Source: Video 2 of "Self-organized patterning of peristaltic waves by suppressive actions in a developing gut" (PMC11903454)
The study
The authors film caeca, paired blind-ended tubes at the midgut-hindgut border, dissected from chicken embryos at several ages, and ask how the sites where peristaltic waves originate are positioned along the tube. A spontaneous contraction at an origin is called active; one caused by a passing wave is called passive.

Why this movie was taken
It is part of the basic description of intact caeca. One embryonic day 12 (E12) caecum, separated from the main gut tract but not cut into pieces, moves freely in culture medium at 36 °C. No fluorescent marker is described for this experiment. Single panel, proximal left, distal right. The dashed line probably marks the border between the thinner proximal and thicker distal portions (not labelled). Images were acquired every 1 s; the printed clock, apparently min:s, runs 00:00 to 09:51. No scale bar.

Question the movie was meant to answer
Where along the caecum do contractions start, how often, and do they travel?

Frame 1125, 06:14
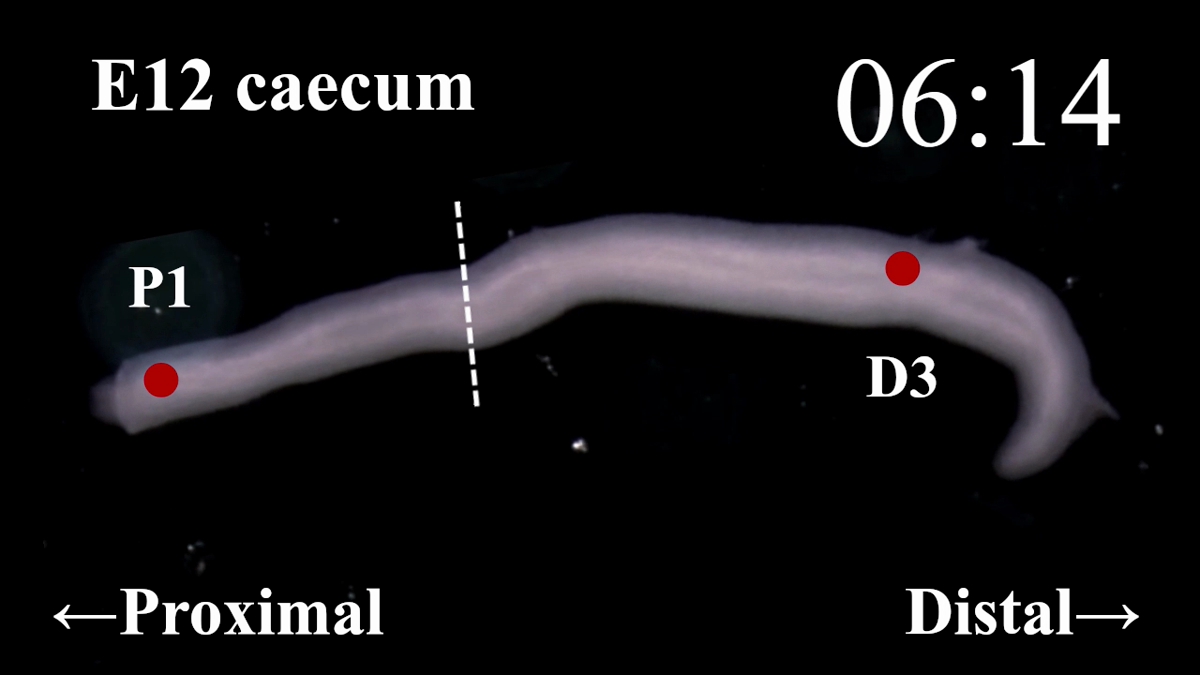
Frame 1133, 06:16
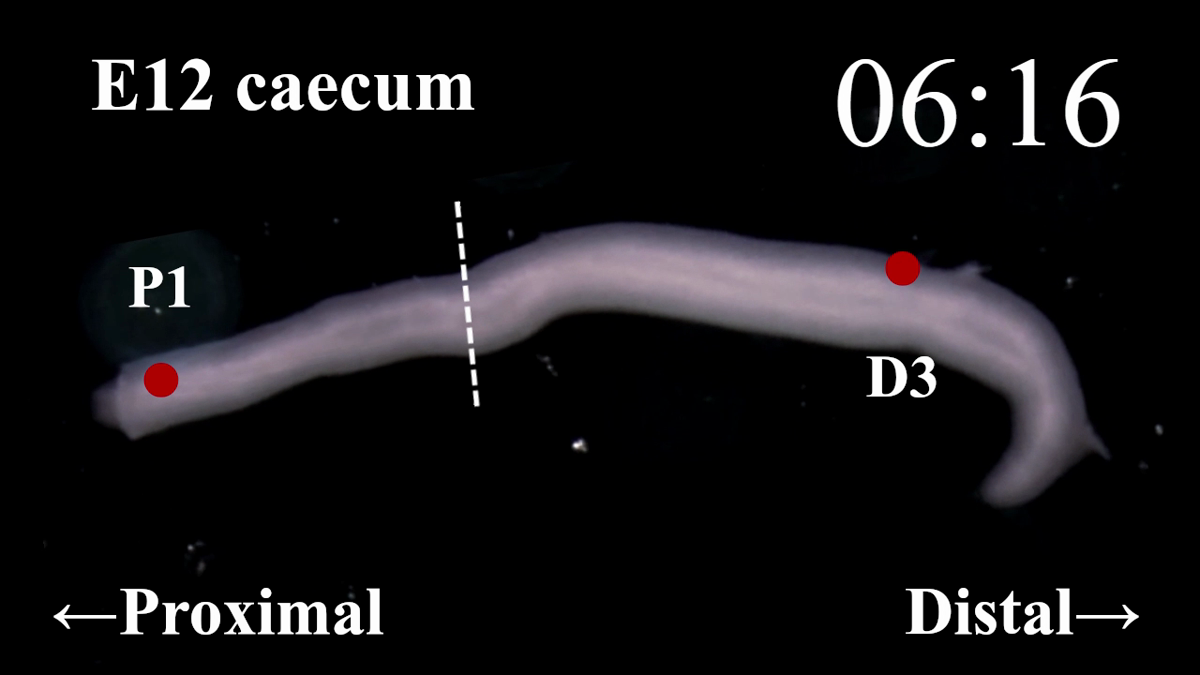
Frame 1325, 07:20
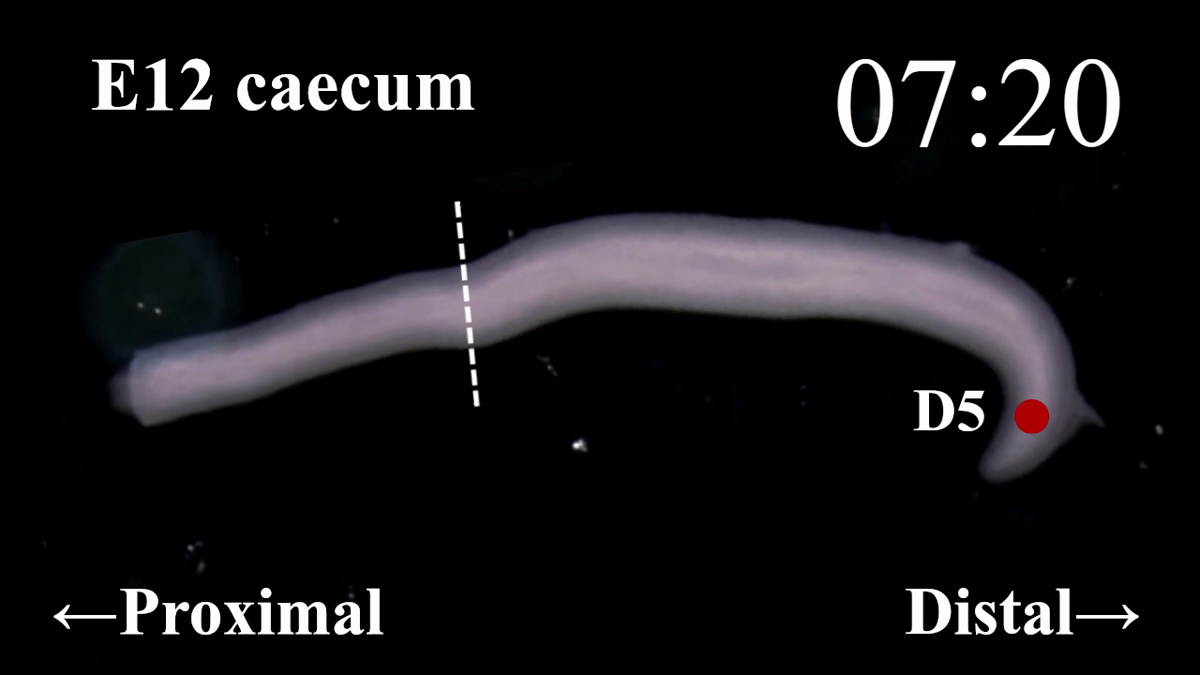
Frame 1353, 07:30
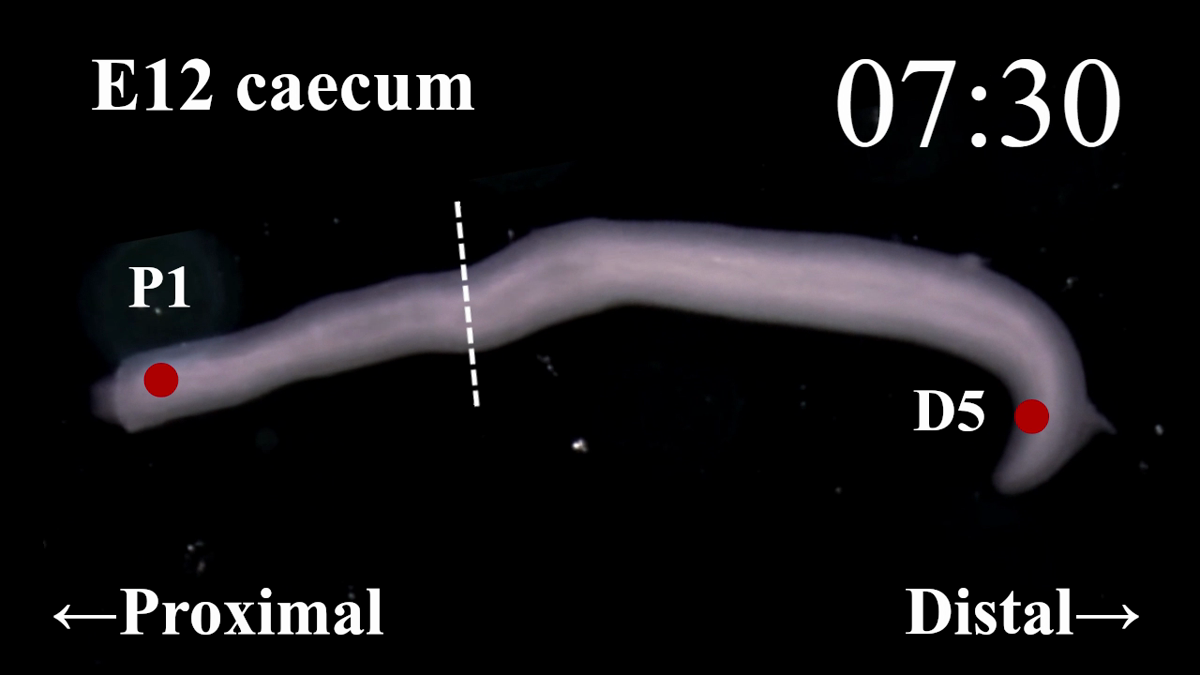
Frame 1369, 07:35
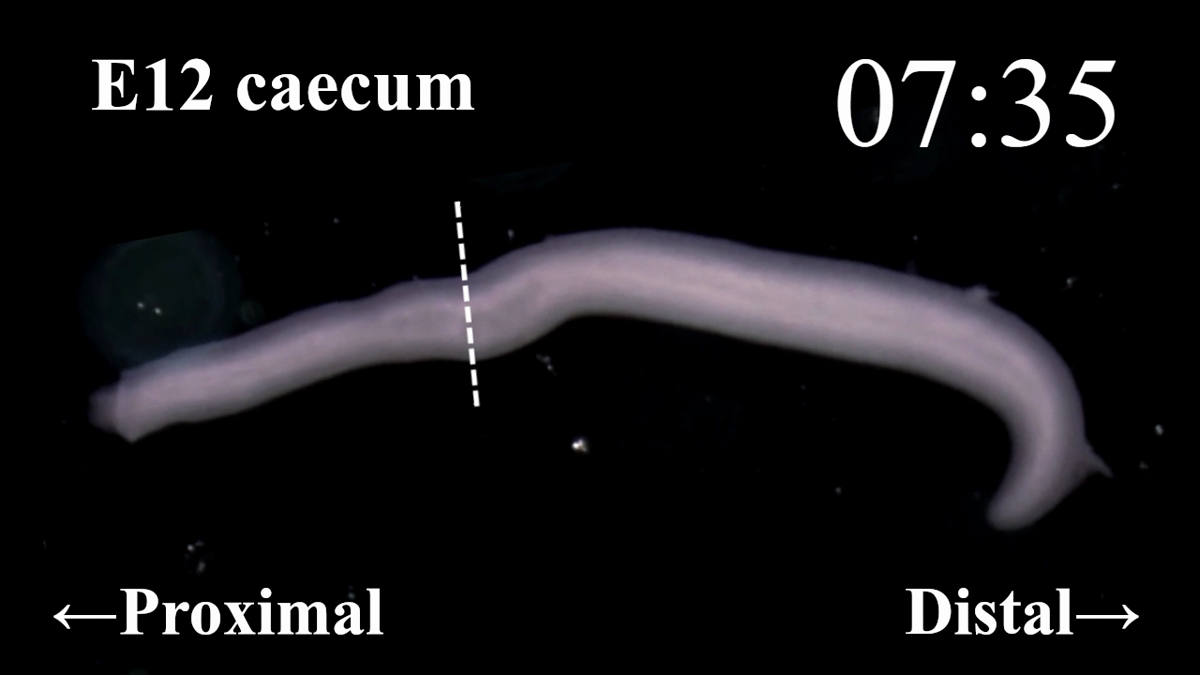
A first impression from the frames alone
Origins give an echo contraction about 10-12 s after a first contraction. Seen, as timed in the notes: D3 fires at about 05:55 and is tight again from about 06:05. The D5 wave passes D3 at about 08:03 and D3 contracts again at about 08:13. P1 fires at about 07:24 and again at about 07:36. In each case the second contraction follows after 10-12 s and spreads poorly: no clear ring at D3, a slow wave that dies from P1, and a one-sided wave from D3. One trigger was an arriving wave, so a passive contraction may also set off the echo. The echo is not obligatory, because the first D5 wave passed D3 at about 07:17 without a marked refiring. Inference: rebound calcium release or an afterdepolarisation at origins that recover sooner than the muscle around them. This would give passive activation a second role, as a trigger for an active contraction.

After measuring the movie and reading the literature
Gut contraction sites sometimes fire twice, seconds apart
In one chick embryo caecum, two sites that start contractions contracted again 10-12 seconds later on three occasions, but most contractions had no such repeat and nothing shows that the first contraction triggers the second.

Does a site that starts a gut wave fire again, as an echo, about ten seconds later? The decisive tests, interval statistics over many caeca and calcium imaging, cannot be run here, and the interval test that could be run did not show an excess. So the repeats are real but a triggered echo is not established.

I measured the width of one E12 caecum along its midline, masking edges under the printed red dots. All three reported pairs are there. D3 narrows at 356 s, partly reopens, and narrows again from 366 s. P1 fires at 445 and 455 s. The second D5 wave squeezes D3 at 482 s and D3 contracts again at 494 s. Both edges move in and the ring is visible. The first D3 repeat stays local. The second P1 wave moves at 2.5 samples/s against 4.0-4.7 in seven other P1 waves, then dies. The last D3 wave runs at normal speed to the tip but fails towards the shaft, which had just contracted.

Counts speak against a rule. A repeat follows 1 of 10 P1 contractions, 2 of 8 D3 contractions, and 1 of 5 waves arriving at D3, three of them weak. Three pairs at 8-14 s against 1.5 expected at random is no excess (p=0.18). The absence of P1 and D3 intervals at 14-32 s favours a separate short class (p=0.01) but is post hoc, and weakens to p=0.049 with the tip, which repeats at 18 s. One E10 caecum shows two pairs at 17-19 s. Isolated P1 shows no interval under 30 s in 26. Tapped P2 shows no separate echo after five contractions, a weak negative because bursts are long.

The best reading is early refiring in tissue whose recovery varies. Cause is untested. Chevalier's model assumes random discharge with a 10-60 s refractory time and favours refiring at the first site. It does not predict refiring at D3 after a wave from the tip, and the P1 wave's death in tissue rested for 18 s also fits poorly.

The authors label two of the three repeats as new origins; the text and figures opened do not discuss pairs. Figures 4, 5, Image2 and Image3 were not opened. What is left is modest: the paper argues that a passing wave resets a site's clock, yet D3 contracted 12 s after one. Pooling intervals after passive arrivals over the one-hour recordings, against shuffled times, would test triggering.

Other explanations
A. Triggered echo (rebound or afterdepolarisation), about 20%. For: tight gaps of 10, 10-11 and 12 s, one after a passive contraction. Against: no statistical excess (p=0.18); 9 of 10 P1 contractions and 4 of 5 waves arriving at D3 had none; E10 and tip pairs are at 17-19 s. The needed tests, pooled intervals over many caeca and calcium imaging, cannot be run here.
B. One prolonged contraction with two phases, about 10%, mainly for the first D3 pair. For: only about 3 of 9 px re-expansion, then long tonic narrowing. Against: the other two pairs launch separate moving waves.
C. Hidden re-entry or reflection around the tube, about 8%. For: P1's second contraction shows more on the upper edge; D3's second wave retraces the arriving wave's path. Against: no connecting wave seen, but one-sided 2D views cannot exclude a circuit.
D. Artefact (red dot, bending, splice), about 2%. Dot-covered edges were masked, both edges narrow, no kept frames are duplicated, and the authors label two of the three second events as new origins.

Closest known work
Nearest: PMC9465477 (Chevalier 2022 commentary; opened in full). Same: random self-depolarisation, refractory time of typically 10-60 s, and a second wave most probably starting at the first site. Left as new: measured short-coupled pairs in real caeca, with slowed or one-sided second waves, and one refiring 12 s after a passing wave; a uniform-refractory midgut simulation does not describe these.
PMC5319669 (Chevalier 2017; opened by keyword): wave nucleation, annihilation, mean frequency and speed at E5-E9 including caeca; no short pairs in the passages read.
PMC8874353 (Shikaya 2022; opened by keyword): map of wave origins with a caecal section; no short pairs in the passages read.
PMC12373395 (gut contractile organoid): title and abstract opening only.
Premature beats with slowed, failing conduction are established in excitable tissue (established knowledge); checks found no gut-specific open paper, and this is not proof that none exists.

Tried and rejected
First midline gave wrong tip endpoints before about 293 s; rebuilt with the geodesically farthest tip. Width jumps at D3 came from the red label overhanging the edge and were masked. Fragment area traces were too drift-ridden to confirm the P2 pairs; frame-difference peaks are partly shared between neighbouring fragments. A fixed 10-12 s delay as a general rule was rejected: 17-19 s at E10, 18 s at the tip. Slowing as a general property of second waves was rejected: shown for 1 (P1), absent in 1 (D3 distal), not applicable to the local one.

